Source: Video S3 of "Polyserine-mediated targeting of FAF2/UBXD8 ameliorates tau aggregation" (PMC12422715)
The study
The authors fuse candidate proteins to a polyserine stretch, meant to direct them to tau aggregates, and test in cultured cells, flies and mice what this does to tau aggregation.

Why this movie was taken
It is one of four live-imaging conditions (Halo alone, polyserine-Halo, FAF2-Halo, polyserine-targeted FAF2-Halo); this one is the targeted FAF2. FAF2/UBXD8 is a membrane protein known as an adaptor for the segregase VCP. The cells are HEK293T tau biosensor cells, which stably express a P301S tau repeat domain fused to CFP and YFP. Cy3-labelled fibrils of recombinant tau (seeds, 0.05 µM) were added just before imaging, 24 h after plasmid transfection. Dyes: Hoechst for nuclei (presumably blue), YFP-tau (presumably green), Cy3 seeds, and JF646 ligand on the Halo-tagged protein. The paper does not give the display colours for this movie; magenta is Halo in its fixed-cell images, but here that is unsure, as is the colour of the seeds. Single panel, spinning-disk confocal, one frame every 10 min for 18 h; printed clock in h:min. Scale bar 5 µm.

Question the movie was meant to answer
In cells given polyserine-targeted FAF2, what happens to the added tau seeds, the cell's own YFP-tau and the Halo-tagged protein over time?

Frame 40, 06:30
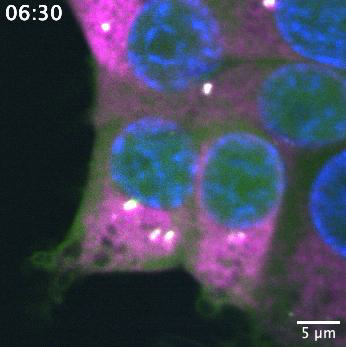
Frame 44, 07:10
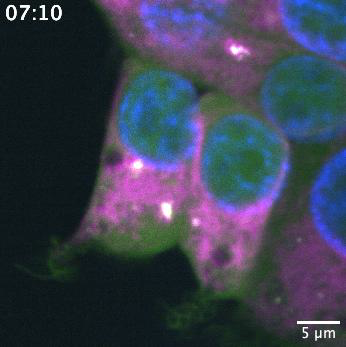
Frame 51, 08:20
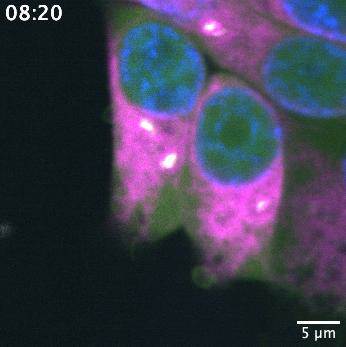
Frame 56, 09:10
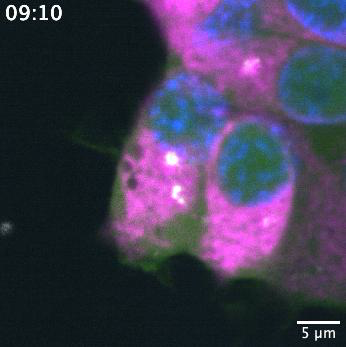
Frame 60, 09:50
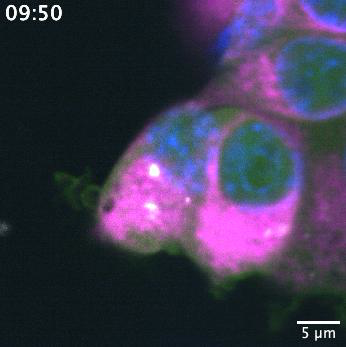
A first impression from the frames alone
The one aggregate with a resolved FAF2 fringe is also one that pales and is not seen again. Frames: this focus has no FAF2 surplus at 06:30, gains a lopsided FAF2 fringe at 06:50 in weakly labelled cytoplasm and keeps it past 08:20. It pales by 09:00–09:10, becomes irregular, and is gone by 09:30. Foci in the pair, where enrichment was not resolved, repeatedly faded and returned. From 09:40 what is probably the same cell shows a dense FAF2 patch near its nucleus without an evident bright focus. Inference: this could be recruitment followed by local disassembly or burial in a FAF2-rich compartment. The cytoplasm also shifted and the nucleus changed plane, so displacement remains the simpler reading.

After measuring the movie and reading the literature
A tau seed gains FAF2, then leaves view
One tau seed gained a coat of the targeted protein within about 20 minutes of appearing and was lost from view three hours later; it half rebrightened just before vanishing while its cell was changing shape, so it more likely left the imaged plane than was taken apart, but one optical plane cannot settle this.

Limits first. This is one focus in one cell, in a movie with one optical plane. Whether it moved in depth cannot be tested directly, and a link between gaining FAF2 and being lost cannot be tested on one event.

What is seen is clear enough. The focus is absent at 06:20 and bright at 06:30. The cytoplasm around it then has almost no extra FAF2. From 06:50 to 09:20 the surround is enriched in 16 of 16 frames, first on one side and later all round. The core is clipped and cannot be judged. No other tracked object in unsaturated FAF2 cytoplasm keeps a strong fringe for three or more frames: this focus supplies both such tracklets out of 20. The counts are 0 of 7 with untargeted FAF2, 0 of 9 with Halo and 1 of 12 with polyserine. The first reader was right about a sustained fringe. 

I do not claim that the fringe depends on polyserine. My first comparison suggested that, but it was confounded by YFP; with matched foci the rates are 6 of 51 and 2 of 19. The method also misses the kind of core enrichment the authors show in Figure 4A.

The loss is real in this plane. Seed-plus-YFP signal falls from 12-16 thousand units to 5.6 thousand at 09:00, climbs to 8.4 and 10.7 thousand, and is zero at 09:30. A nearly doubled signal just before disappearance is awkward for steady dismantling. At that step the local image changes more than in the seven steps before (match 0.60 against 0.73-0.83), while the cells below stay matched at 0.91; that figure is at the edge of the search and is only supportive. Four of 23 tracks dip below half and recover, so fading does not by itself mean destruction. 

Against displacement, no focus could be assigned to this cell in the next 35 frames and the rebrightening was incomplete. The paper's model includes proteasomal turnover of tau. I put displacement at 75%, disassembly at 12% and burial at 8%. The late FAF2 patch is weak evidence, since similar patches form without a focus in the untargeted movie.

The source paper states that targeted FAF2 co-localises with seeds, shows it from this movie with another focus, and concludes that seeds persist. Disaggregation of tau by VCP is known elsewhere, but the paper finds its effect independent of VCP. What remains is the arrival time of one fringe and one loss without a settled cause.

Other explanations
1. Local disassembly or proteasomal turnover (about 12%). For: peak falls from about 170 to 75, recovery is only partial, never seen again; the paper's model (Fig. 8) has FAF2PS promoting tau degradation and Fig. 2E shows lower YFP in FRET-positive cells. Against: near-doubling before loss, one-step loss, and the authors' statement that labelled seeds persist (Fig. 4C). 
2. Burial in a FAF2-rich compartment (about 8%). For: dense FAF2 patch later. Against: burial need not erase green and grey; similar juxtanuclear patches form without a focus in the untargeted FAF2 movie. 
3. Another lateral fate, such as leaving the cropped field or the cell (about 5%). It was well inside the frame at 57, so leaving the field needs a large jump. 
4. Fringe as clipping, compression or Cy3 bleed. Against: equally clipped core at frame 40 gives +9; 0 of 86 Halo-only detections exceed +20. 
5. Fringe as a polyserine-type assembly on the seed instead of coating: not excluded; the one sustained fringe elsewhere is in the polyserine movie.

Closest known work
PMC12422715 (opened): same movie and same recruitment; does not describe this focus and concludes seeds persist. Left as new: only the timing of one fringe (about 20 min) and an unexplained loss, n=1. 
PMC9894937 (opened, passages): VCP is recruited to ubiquitylated tau aggregates in HEK cells and disaggregates them with the proteasome; the disassembly reading would resemble this, but there it is VCP and here the source paper finds FAF2PS acts independently of VCP. 
PMC12926022 (opened, passages): polyserine assemblies localise tau seeds in live biosensor cells; no FAF2. 
PMC9934293 (abstract only): polyserine-rich condensates as sites of tau aggregation.

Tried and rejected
Whole-field focus or brightness change at the loss: none. My first comparison (18/123 here against 3/84 in S4) as proof that the fringe needs polyserine: withdrawn, because S4 foci carry more YFP, which lowers red minus green, and the matched comparison does not separate them; in the band of excess green 25-55 it runs the other way (3/43 here, 2/12 in S4). My first statement that the first reader was wrong about 'the one aggregate': withdrawn for sustained fringes. The detector found no sustained surround on the right-pair-cell focus of the kind used in Fig. 4A (+7 to -11 in frames 34-38), so it misses enrichment confined to the core. Checks were cut off, failed or empty.

